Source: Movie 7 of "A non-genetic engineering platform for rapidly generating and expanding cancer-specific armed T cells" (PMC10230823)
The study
The authors culture human blood mononuclear cells with IL-2 and a bispecific antibody (BsAb). One end binds CD3 on T cells; the other binds prostate-specific membrane antigen (PSMA). The resulting T cells, carrying antibody on their surface ("BsAb-armed"), are tested with human prostate cancer lines.

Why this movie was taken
It is one of a set pairing T cells, cultured with a standard anti-CD3 antibody (OKT3) or one of four BsAb designs, with LNCaP (the PSMA-positive line) or PC-3 cells. Here the cancer cells are PC-3 and the T cells carry the Fab-scFv design (anti-PSMA Fab, anti-CD3 scFv). Cancer cells were seeded 24 h before T cells were added, at 2 T cells per cancer cell. Single panel, greyscale transmitted light, no fluorescent marker; black side bars are not data. The methods give one image every 5 min for 10 h, but the file's frame count does not clearly match this. No clock or scale bar is visible in the frames supplied.

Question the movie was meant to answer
How do these armed T cells move and behave around PC-3 cells, and what happens to the PC-3 cells over time?

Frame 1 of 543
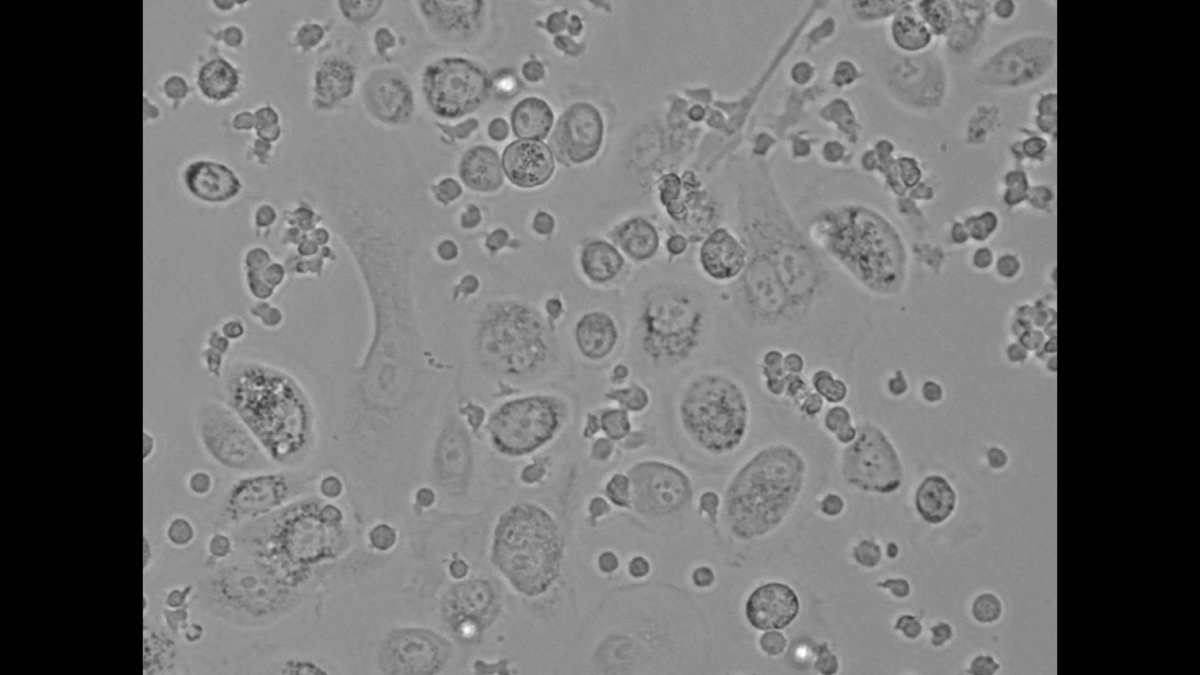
This co-culture asks whether armed T cells attack a tumour that should lack their target. The small, compact cells are the T cells. The much larger ones are PC-3 carcinoma cells, varied in size and spread, with nuclei and prominent nucleoli, and one near the centre appears to have two nuclei. In target-positive cultures, the antibody bridges CD3 to PSMA, so the T cell stops crawling, forms a synapse and releases perforin and granzymes, and the target swells or blebs. PC-3 is known from other work to express little or no PSMA, so the bridge should have little to hold. Any killing here would suggest residual PSMA, alloreactivity or IL-2-driven, antigen-independent cytotoxicity.

At the start, many T cells are polarised, with a narrow protrusion that is probably a uropod, the trailing tail of a crawling lymphocyte. Others are round or gathered in small clusters, perhaps held by activation-induced adhesion. A few touch PC-3 cells, but contact alone does not show a synapse. Most PC-3 cells keep smooth outlines and visible nuclei. Some are rounded or coarsely granular, and one granular body beside a T-cell cluster may be dying or dead; stress, division or earlier attack could explain such cells, and later frames must separate these.

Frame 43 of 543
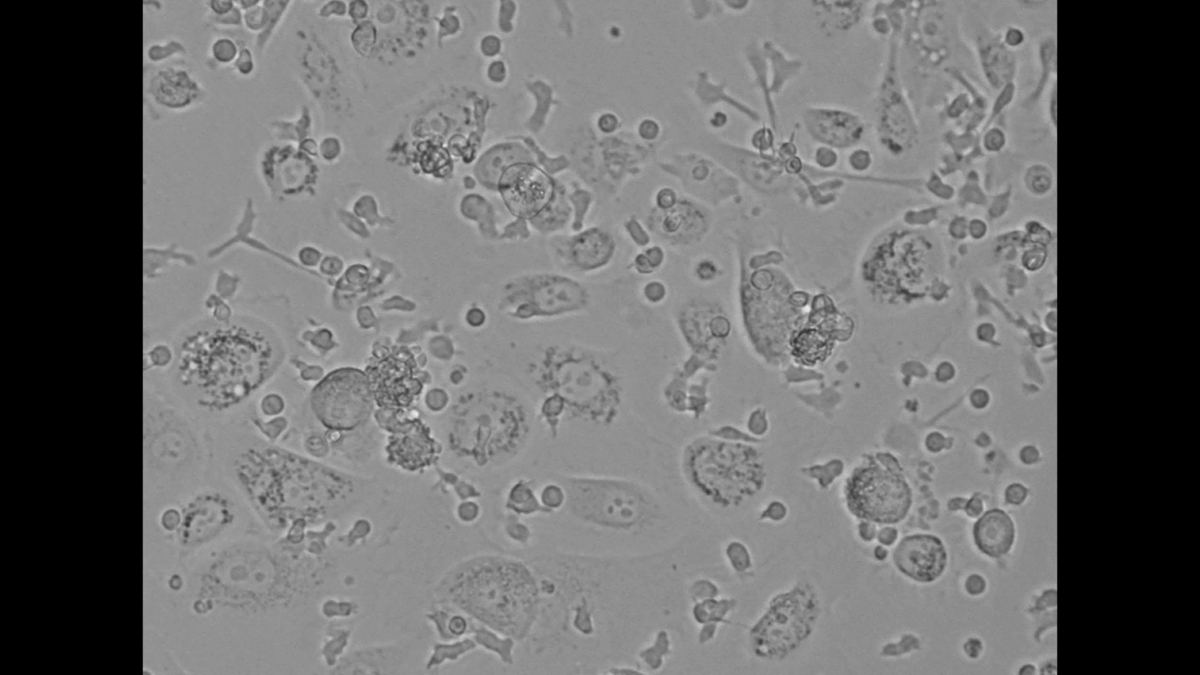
Several PC-3 cells have now collapsed beside T cells, so this supposedly target-poor line is not fully spared. A spread, nucleated cell rounds by frame 10 and is a shrunken, rough granular body by 28, with T cells gathered on it. A granular cell reached by a T cell around 25-28 condenses by 31-34 and blebs by 37-40. Just below it, a small pale cell, touched by T cells at its ends from frame 19, rounds up knobbly by 37 and is a granular ball by 43. None divides or respreads, which fits apoptosis better than mitosis.

A large elongated PC-3 cell beside them retracts from about frame 28, with bright vacuoles at one end, into a smooth sphere by 43; its fate is open. The large binucleate cell, crossed by several T cells, also draws in its margins.

The T cells are more elongated and several initial clusters have loosened, so most seem to be crawling and sampling rather than arrested. Many PC-3 cells stay spread with visible nuclei despite contacts, suggesting selective injury. IL-2-driven, NKG2D-type recognition or alloreactivity could explain it, but spontaneous death remains possible without a T-cell-free control.

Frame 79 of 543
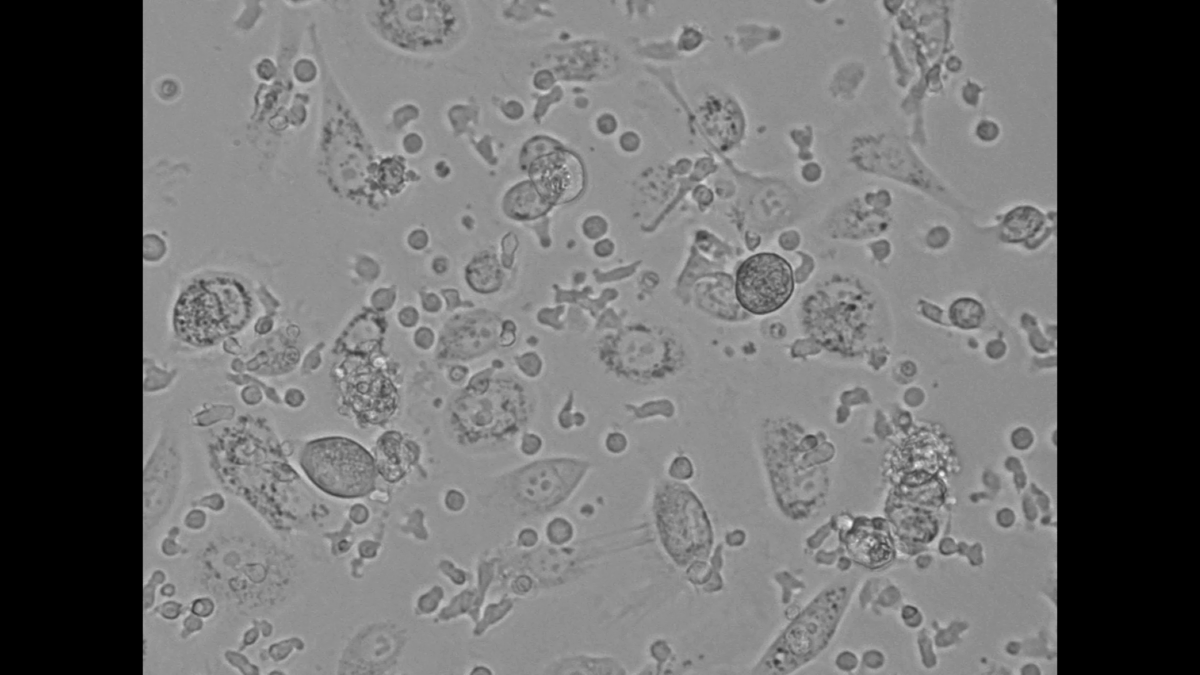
Another PC-3 cell now dies among T cells. Its edge has pulled back along retraction fibres by frame 40; it rounds by 46 with several lymphocytes at its margin, blebs by 52, and by frames 70-79 has broken into a foamy mass of vesicles, never dividing. Blebbing then fragmentation fits caspase-driven apoptosis, as granzymes or death receptors could cause, probably passing into secondary necrosis. The trigger is not visible.

Contact is not always lethal. The earlier remnant, with T cells attached, shifts from one PC-3 cell to the next, perhaps dragged by them. A granular cell it touches draws in around frame 52 but has flattened again by frame 73, so rounding can be reversible. The large binucleate cell it left becomes a smooth sphere by frame 61 and stays so, neither dividing nor blebbing: mitotic arrest or early injury are both possible. The previously rounded sphere persists too, now more oval. Most other PC-3 cells remain spread while polarised T cells keep moving among them, so killing still looks selective.

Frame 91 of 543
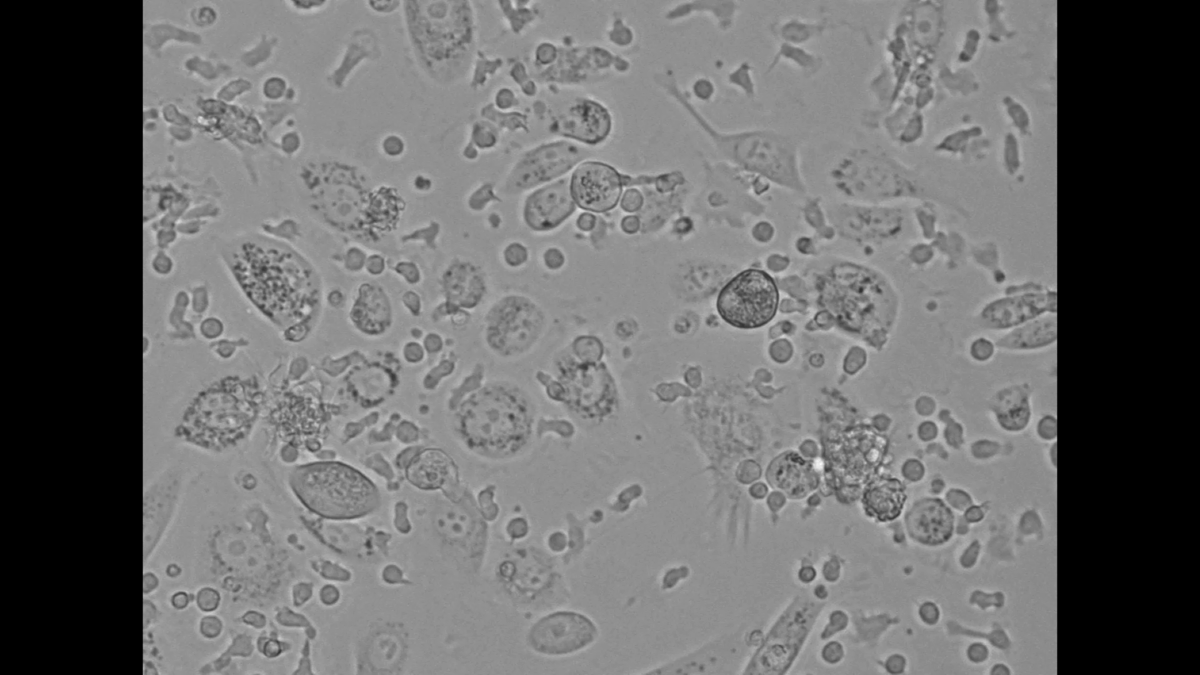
Injury now clusters around the foamy corpse. A PC-3 cell pressed beneath it tightens by frame 91 into a small, knobbly ball without dividing, suggesting a further apoptosis. Its two neighbours, one more swollen and one less rough-edged, stay rounded with T cells touching them. Repeated T-cell attack could spread damage locally, but crowding by dying cells or shared stress could too. At the culture's upper left, a thin PC-3 cell carrying several T cells also crumples between frames 85 and 91, though its fate is unclear.

Other PC-3 cells withstand contact. The oval cell with T cells at its edge flattens by frame 85 and migrates, trailing retraction fibres, so its adhesion and actin machinery still work. A small rounded cell beside a T cell also loosens and spreads. The two smooth rounded cells neither divide nor bleb, making ordinary mitosis less likely. T cells keep changing shape and partners, so most still look like scanning cells, not cells held in stable synapses.

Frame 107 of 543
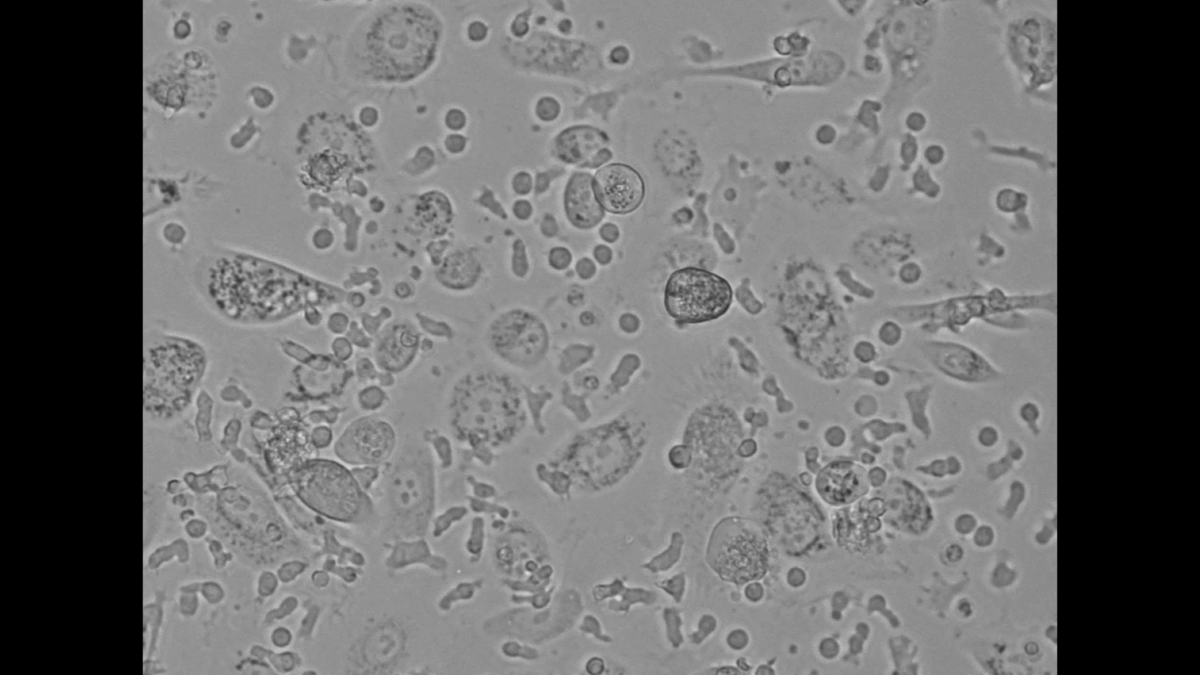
Injury around the foamy corpse now splits into death and recovery. The knobbly ball breaks into loose vesicles by frames 104-107, completing the apoptosis suspected earlier. Nearby, a body of condensed granular contents swells inside a clear, distended membrane from frame 102. That looks like secondary necrosis, in which a dying cell loses volume control, but the cells overlap around frame 99, so this could be the old corpse or a freshly injured neighbour.

The rounded cell on the other side of the knobbly ball flattens again from frame 94, and the granular cell beneath the pile stays spread. The migrating cell with retraction fibres contracts into a smooth oval by frames 102-104, then begins to flatten by frame 107. Another blistered PC-3 cell, near the oval cell, turns vesicular around frame 102 yet seems smoother by frame 107. In other systems, cells can repair sublethal perforin damage, and that is possible here. One smooth sphere still has not divided, while most T cells keep crawling.

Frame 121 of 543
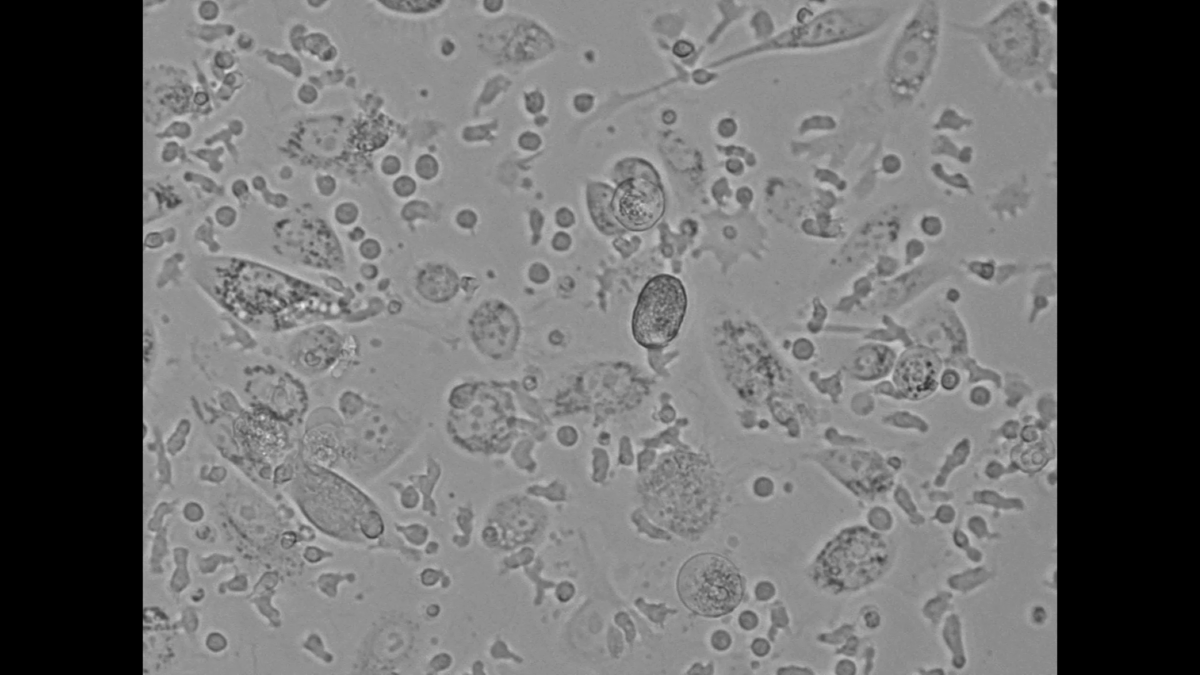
Lytic death now stands out beside apoptotic fragmentation. A large PC-3 cell already swelling at frame 107 rounds into a near-perfect sphere by frame 121, its granular contents gathered to one side under a thin, clear membrane. That suggests the cell has lost ion and water control and the membrane has come away from a collapsed cytoskeleton. Perforin injury could do this directly, as could secondary necrosis. In the lower-left cluster, a rounded, nucleated cell turns vesicular around frames 112-116 and bears a clear balloon by frame 119, probably dying the same way, while the spread neighbour it overlaps keeps its nucleoli.

Proximity to corpses is not enough to kill. The vesicular remnants and a rounded, dark-granuled cell move away, some with T cells touching, while the two granular PC-3 cells beside them stay intact. A pale cell contacted by T cells spreads broadly by frames 112-119, then partly retracts. The dark smooth cell goes from round to oval without dividing, and most T cells keep crawling.

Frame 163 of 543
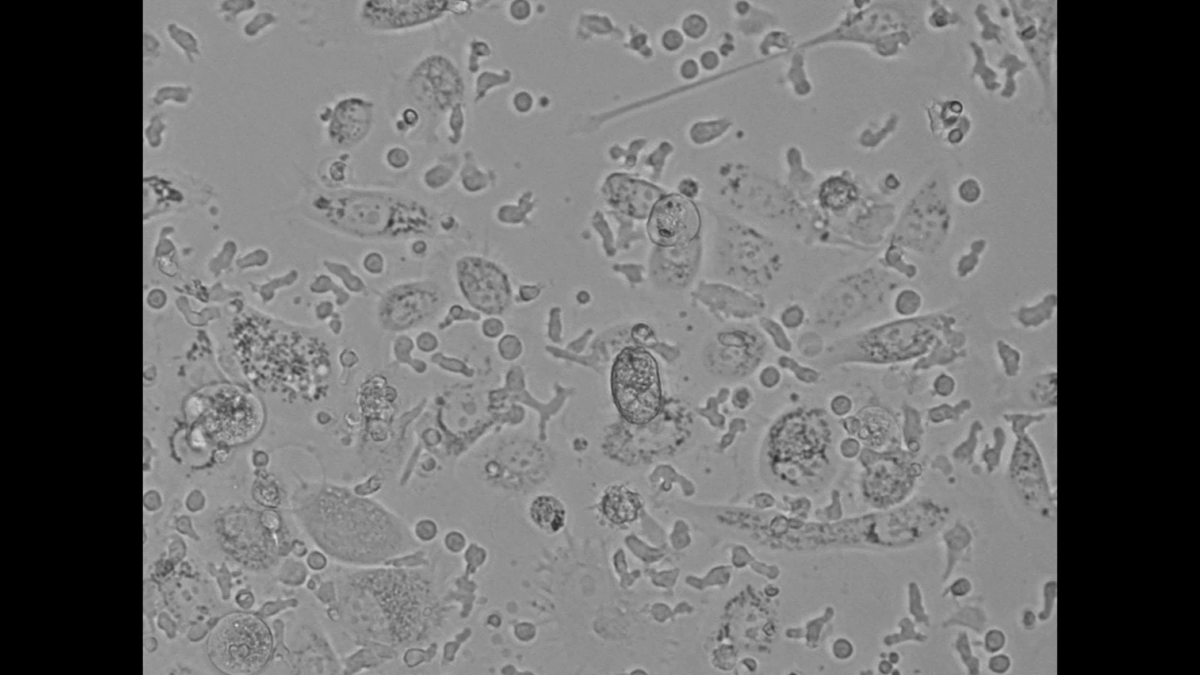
PC-3 death continues along two routes. A small rounded cell with a T cell at its edge by frames 121-127 shrinks to a dense ball by 136-139, blebs by 142-151 and is a foamy cluster by 154, never dividing: an apoptosis-like sequence completed in about ten images. The dark-granuled cell I left moving among the corpses instead pushes out a clear balloon by frame 128. Its contents collapse to a compact remnant by 139-149, as expected once the membrane detaches from the cortex and ion control fails. The earlier ballooned sphere drifts on intact, probably detached, so swelling need not bring prompt rupture. The dark oval cell, long undivided, develops large internal vacuoles by frame 163, now favouring delayed injury over mitotic arrest.

Others cope. A granular spindle cell at the upper right roughens around 128-135 and rounds by 142-148 as T cells pass, but its nucleus stays visible; by 160-163 its granules are heaped to one side while a pale lamella spreads from the other, so it seems to be reattaching. An oval cell elongates into a long spindle from frame 128, and the smooth cell beside the lower-left corpses stays spread. T cells remain mostly polarised and mobile, so susceptibility still varies between PC-3 cells, with the trigger unproven.

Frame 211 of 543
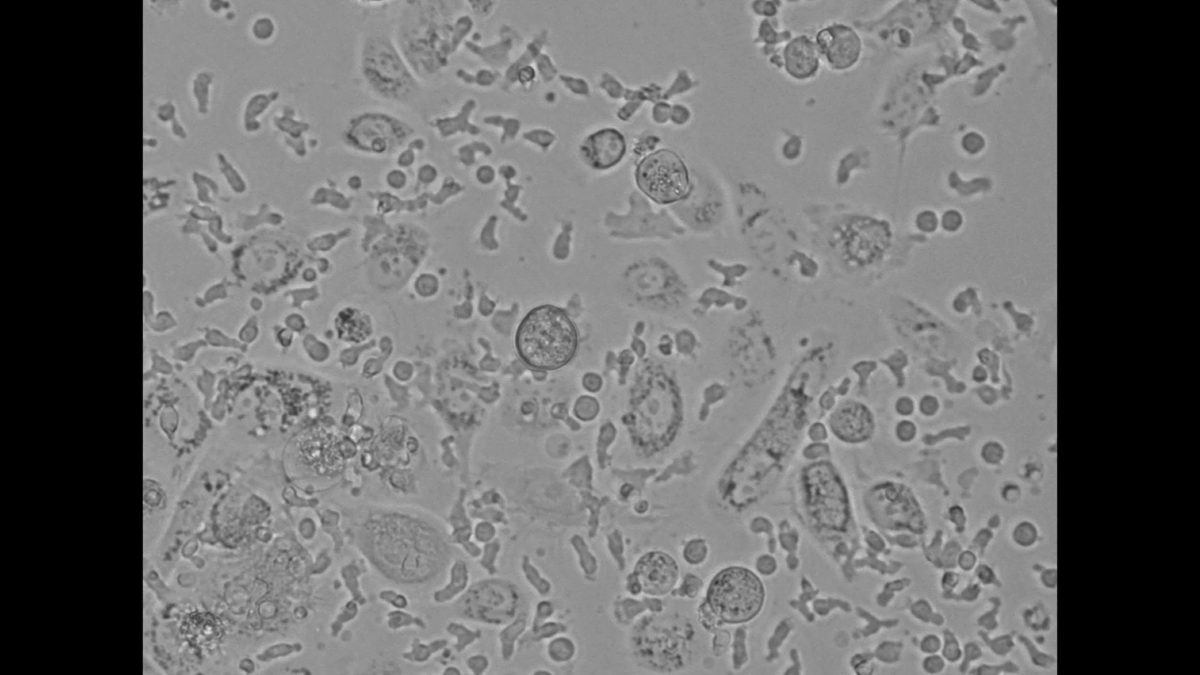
One PC-3 cell now shows the full passage from rounding to swelling. The long-undivided, vacuolated cell blebs vigorously by frame 171, is rounded by 179-187 and becomes a taut, smooth sphere from about 193. That order suggests an apoptosis-like phase with active cortical contraction, then loss of volume control as the membrane swells (secondary necrosis). Granzyme and perforin injury could explain it, but no delivery is visible. Lower down, a granular, spread cell draws in by 187-193 and is a smooth sphere by 199-211 with a vesicular body stuck to its edge. Its granules stay evenly spread and no clear balloon separates, so mitotic rounding is at least as likely as injury.

The long-tailed cell at the upper right retracts its process, rounds by frames 187-195, blebs briefly around 205 and is replaced by two similar, smaller spheres at 211. This is probably a mitosis, although cleavage itself is not shown, and T cells nearby have not stopped it. The granular cell that had heaped its granules lies flat by 169, with its nucleus and bright vacuoles visible, so its contraction was reversible.

The cell beneath the blebbing one keeps its nucleus and stays flat. Mobile T cells still surround these survivors, so death, growth and motility coexist.

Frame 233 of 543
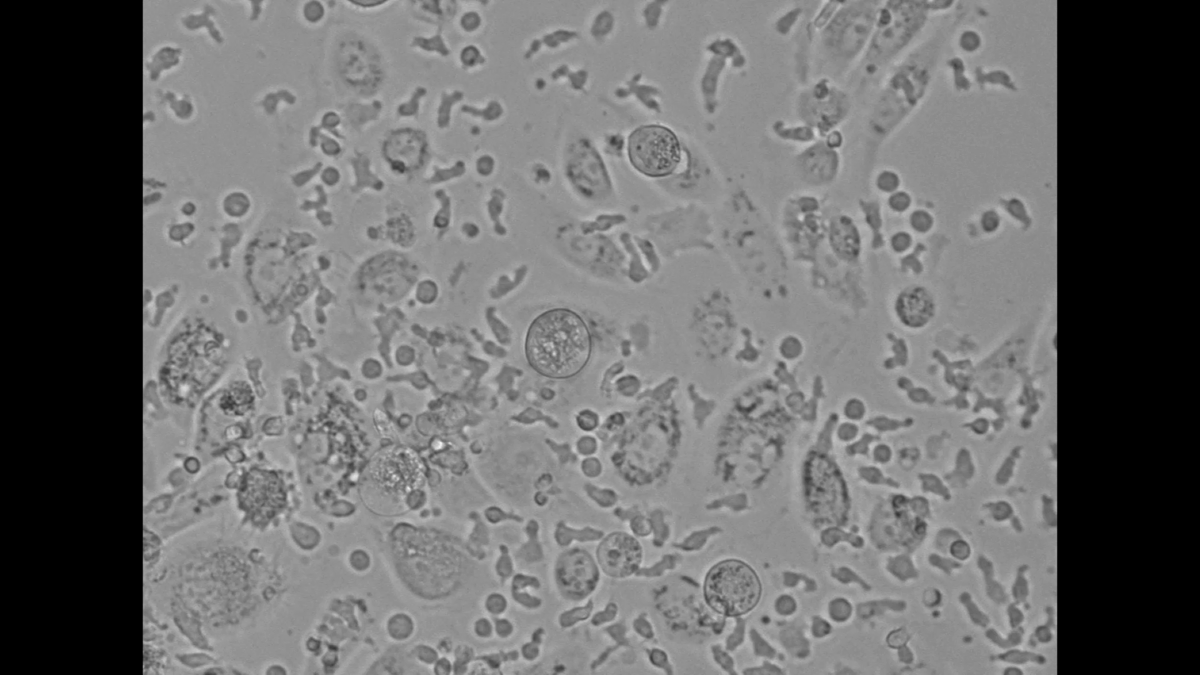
The suspected mitosis has yielded daughters that reattach: the paired spheres at the upper right stay together through frame 222, then lose their taut outlines and flatten from about 229 to 233. This strengthens the case for a completed division, showing that at least one PC-3 cell can cycle and rebuild its adhesions with T cells close by. The smooth lower sphere shows a bright bar across its middle at frame 229, as an aligned chromosome plate would give, so mitosis is becoming the better reading there. Another rounded cell, above the central sphere, lengthens from frame 215 into a flat oval, and a contracted granular cell to its right spreads broadly by frames 226-229. Rounding alone therefore does not mark a dying cell.

Injury still progresses among the lower-left corpses. A nucleated, granular cell draws in by frames 218-222 and is a compact, knobbly ball by frame 233, consistent with cortical contraction early in apoptosis, though retraction is not yet excluded. Its granule-rich neighbour gathers its vesicles more tightly but stays attached. The central swollen sphere persists without evident rupture, so ballooning is prolonged. T cells remain largely mobile, with no stable synapse evident.

